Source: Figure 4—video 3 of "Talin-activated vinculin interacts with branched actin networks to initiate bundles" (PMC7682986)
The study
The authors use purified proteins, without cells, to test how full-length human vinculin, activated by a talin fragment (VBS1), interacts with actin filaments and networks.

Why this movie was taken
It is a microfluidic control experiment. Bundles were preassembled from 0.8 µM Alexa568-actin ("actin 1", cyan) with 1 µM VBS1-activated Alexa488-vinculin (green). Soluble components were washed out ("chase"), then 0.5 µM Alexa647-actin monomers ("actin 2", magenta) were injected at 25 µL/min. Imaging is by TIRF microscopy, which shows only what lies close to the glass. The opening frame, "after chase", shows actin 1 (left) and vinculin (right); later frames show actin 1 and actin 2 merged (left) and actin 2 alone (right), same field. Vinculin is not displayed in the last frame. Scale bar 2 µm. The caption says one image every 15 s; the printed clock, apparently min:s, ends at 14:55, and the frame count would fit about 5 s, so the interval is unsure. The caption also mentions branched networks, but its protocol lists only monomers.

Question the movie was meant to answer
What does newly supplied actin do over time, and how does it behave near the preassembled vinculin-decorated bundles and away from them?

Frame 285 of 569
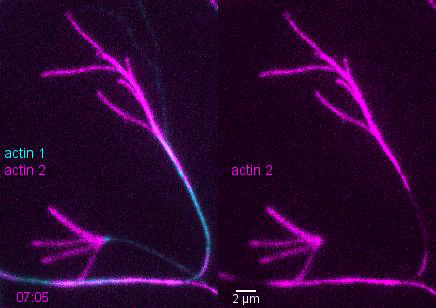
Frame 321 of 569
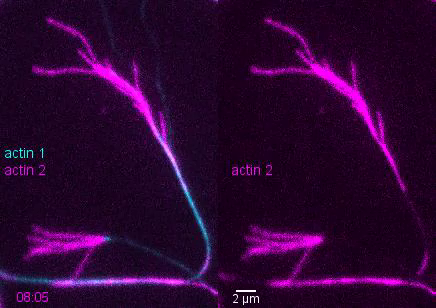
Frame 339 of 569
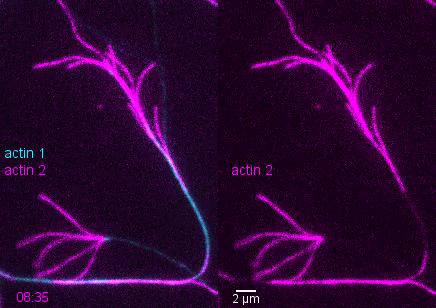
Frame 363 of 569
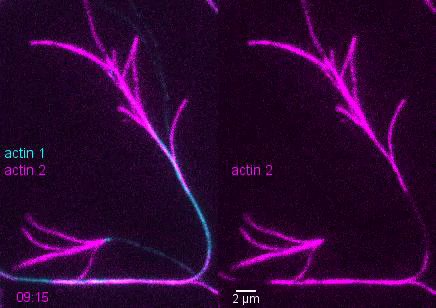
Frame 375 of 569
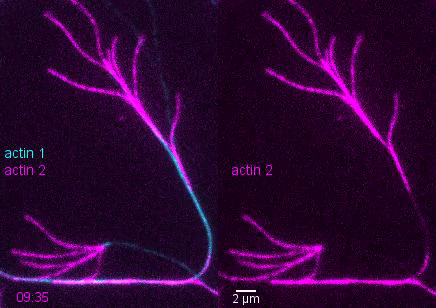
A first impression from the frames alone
The two arms of one vinculin-decorated bundle hold new filaments very differently. Seen: filaments landing on the lower arm stay for minutes, and the segments growing along it do not visibly splay. On the upper arm, also vinculin-rich in the opening frame, the V filaments unzip again and again down to the fixed lower edge of actin 2 (11:45, 12:10, 12:40, 13:35). So the contrast in the notes, lasting contact with old bundle but reversible contact between new filaments, is incomplete: contact with old bundle can be reversible too. Inference: retained vinculin may differ between arms after 00:00, the lower arm may be stuck to the glass, flow may press filaments onto one arm and lift them off the other, or polarity may matter. The captured filaments run antiparallel to most growth in the lower arm, whereas the V filaments lie along their own parent bundle. A polarity-dependent grip by retained vinculin would be new, but this movie cannot isolate it.

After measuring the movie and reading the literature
One bundle, two arms, different hold on filaments
On one preassembled actin bundle, new filaments growing along one arm peeled off again and again while those along the other arm never did, and the peeling arm also had less vinculin, moved more and ended freely, so the cause cannot be told from this movie.

First, what could not be tested: there is one bundle, vinculin was imaged once before growth, and no movie repeats the washed-bundle experiment. The cause of any difference between the arms is therefore untested.

What is seen: fresh actin grows from filament ends within an old vinculin bundle. Following the bundle image by image, new actin lay clearly beside the upper arm in 255 of 1173 stretch-images and beside the lower arm in 0 of 1257. Looser and stricter thresholds gave 353 against 4, and 216 against 0. Peeling is about 60% near the fork and 1-6% near the base. Near the fork it becomes lasting splay (59 of 60 late images); unzipping near the fixed lower edge was scored in only 10 of 180 images. I left out the stretch at the junction (63 of 139), where I judge a neighbouring bundle intrudes.

The claim that filaments landing on the lower arm stay is half right. One lands near 06:35 and stays to the end, and most that land from about 09:20 remain. But about five contacts or close approaches are lost within one to three images. The lower arm also lets go.

The arms were unequal. The lower arm had about twice the vinculin signal (81 against 43) and jittered less (15-38 against 53-87 nm). Its growing filaments also had old bundle to lie on, while upper-arm filaments outgrew theirs. Across stretches, peeling goes with low vinculin (-0.86; -0.68 with the junction) and equally with jitter (+0.89). Within the upper arm neither relation is significant, while arc position orders peeling exactly. A free-end lever would fit, but cannot be everything, since a few short filaments peel in the first five minutes. I favour a mix, with 0.3 that vinculin amount is the main part.

Polarity is a poor explanation. New segments on both arms extend the same way along the bundle, and the lower arm holds these as well as fan filaments running the other way. The paper also shows vinculin joining both orientations. The polarity of adjacent old filaments is unknown, so this is not a strict exclusion.

The source figure shows this field, labels both arms 'organize', and prints kymographs in which the lower arm is smooth and the upper one streaked. The passages read do not discuss it. Vinculin's directional catch bond is known and not needed here. What is left as new is a local count on one bundle, most likely ordinary.

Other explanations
1. Geometry and mobility alone, no role for the vinculin difference (0.35). For: jitter and arc position track peeling at least as well as vinculin does; peeling grows with filament length. Against: early peeling of short filaments.
2. Polarity-dependent grip or directional catch bond (0.05-0.1). For: fan filaments extend opposite to most lower-arm growth; vinculin's directional catch bond is known. Against: new segments on both arms advance in the same direction along the bundle, towards the fork, yet 0 of 1257 lower-arm stretch-images peel, so the lower arm holds both orientations. Limit: polarity of the old filaments next to each is unknown.
3. Lower arm stuck to the glass or taut (contributing, about 0.5). For: low jitter. Against: it still moves 15-38 nm image to image; sticking need not hold new filaments.
4. Flow pressing filaments onto one arm (0.15). For: not excluded, flow direction in the image was not found in what I read. Against: the fan swings both ways between images.
5. Artefact of focus, drift, repeats or display (under 0.05). Repeats removed, bundle followed per image, result stable over three thresholds, splayed filaments plainly visible.

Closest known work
PMC7682986 (opened in passages; nearest): same movie, capture of naked filaments by a fraction of immobilised active vinculin. Left as new: the arm-by-arm count of peeling, brief releases from the 'catching' arm, and the accompanying vinculin and jitter difference.
PMC10721916 (opened in passages): vinculin-actin directional catch bonds, citing Huang et al. 2017 (not opened). Load direction, not capture by a bundle.
PMC11532549 (opened in passages): active vinculin can bundle filaments and cap barbed ends; bears only on the side note.
PMC9479110 (search opening only): fascin bundles depend on filament length; other crosslinker.
Five searches (titles and abstracts only) returned no report of peeling compared with local retained vinculin.

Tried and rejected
Polarity as cause: growth direction along the bundle is the same on both arms. 'Vinculin alike on both arms': the lower arm has about twice as much. Vinculin as sole cause: no significant relation within an arm, and jitter does as well. Free-end lever as sole cause: some early peeling of short filaments. Automatic growth-edge rates were unreliable for some segments and are not used. The touch detector merged neighbouring filaments, so releases are called by eye.
Other movies: Figure 3 video 3 keeps a zippered loop for minutes, with soluble vinculin; Figure 3 video 1 shows no clear bundles without vinculin; Figure 4 video 1 shows retention at a vinculin spot; Figure 3 video 2 decoded but not viewed.
Side note, one filament: the outer edge of the first captured filament stays near s 336-337 from 06:35 to 09:20 while free fan reach grows from about 66 to 84 px (06:40-08:40). An already capped or broken end is not excluded.

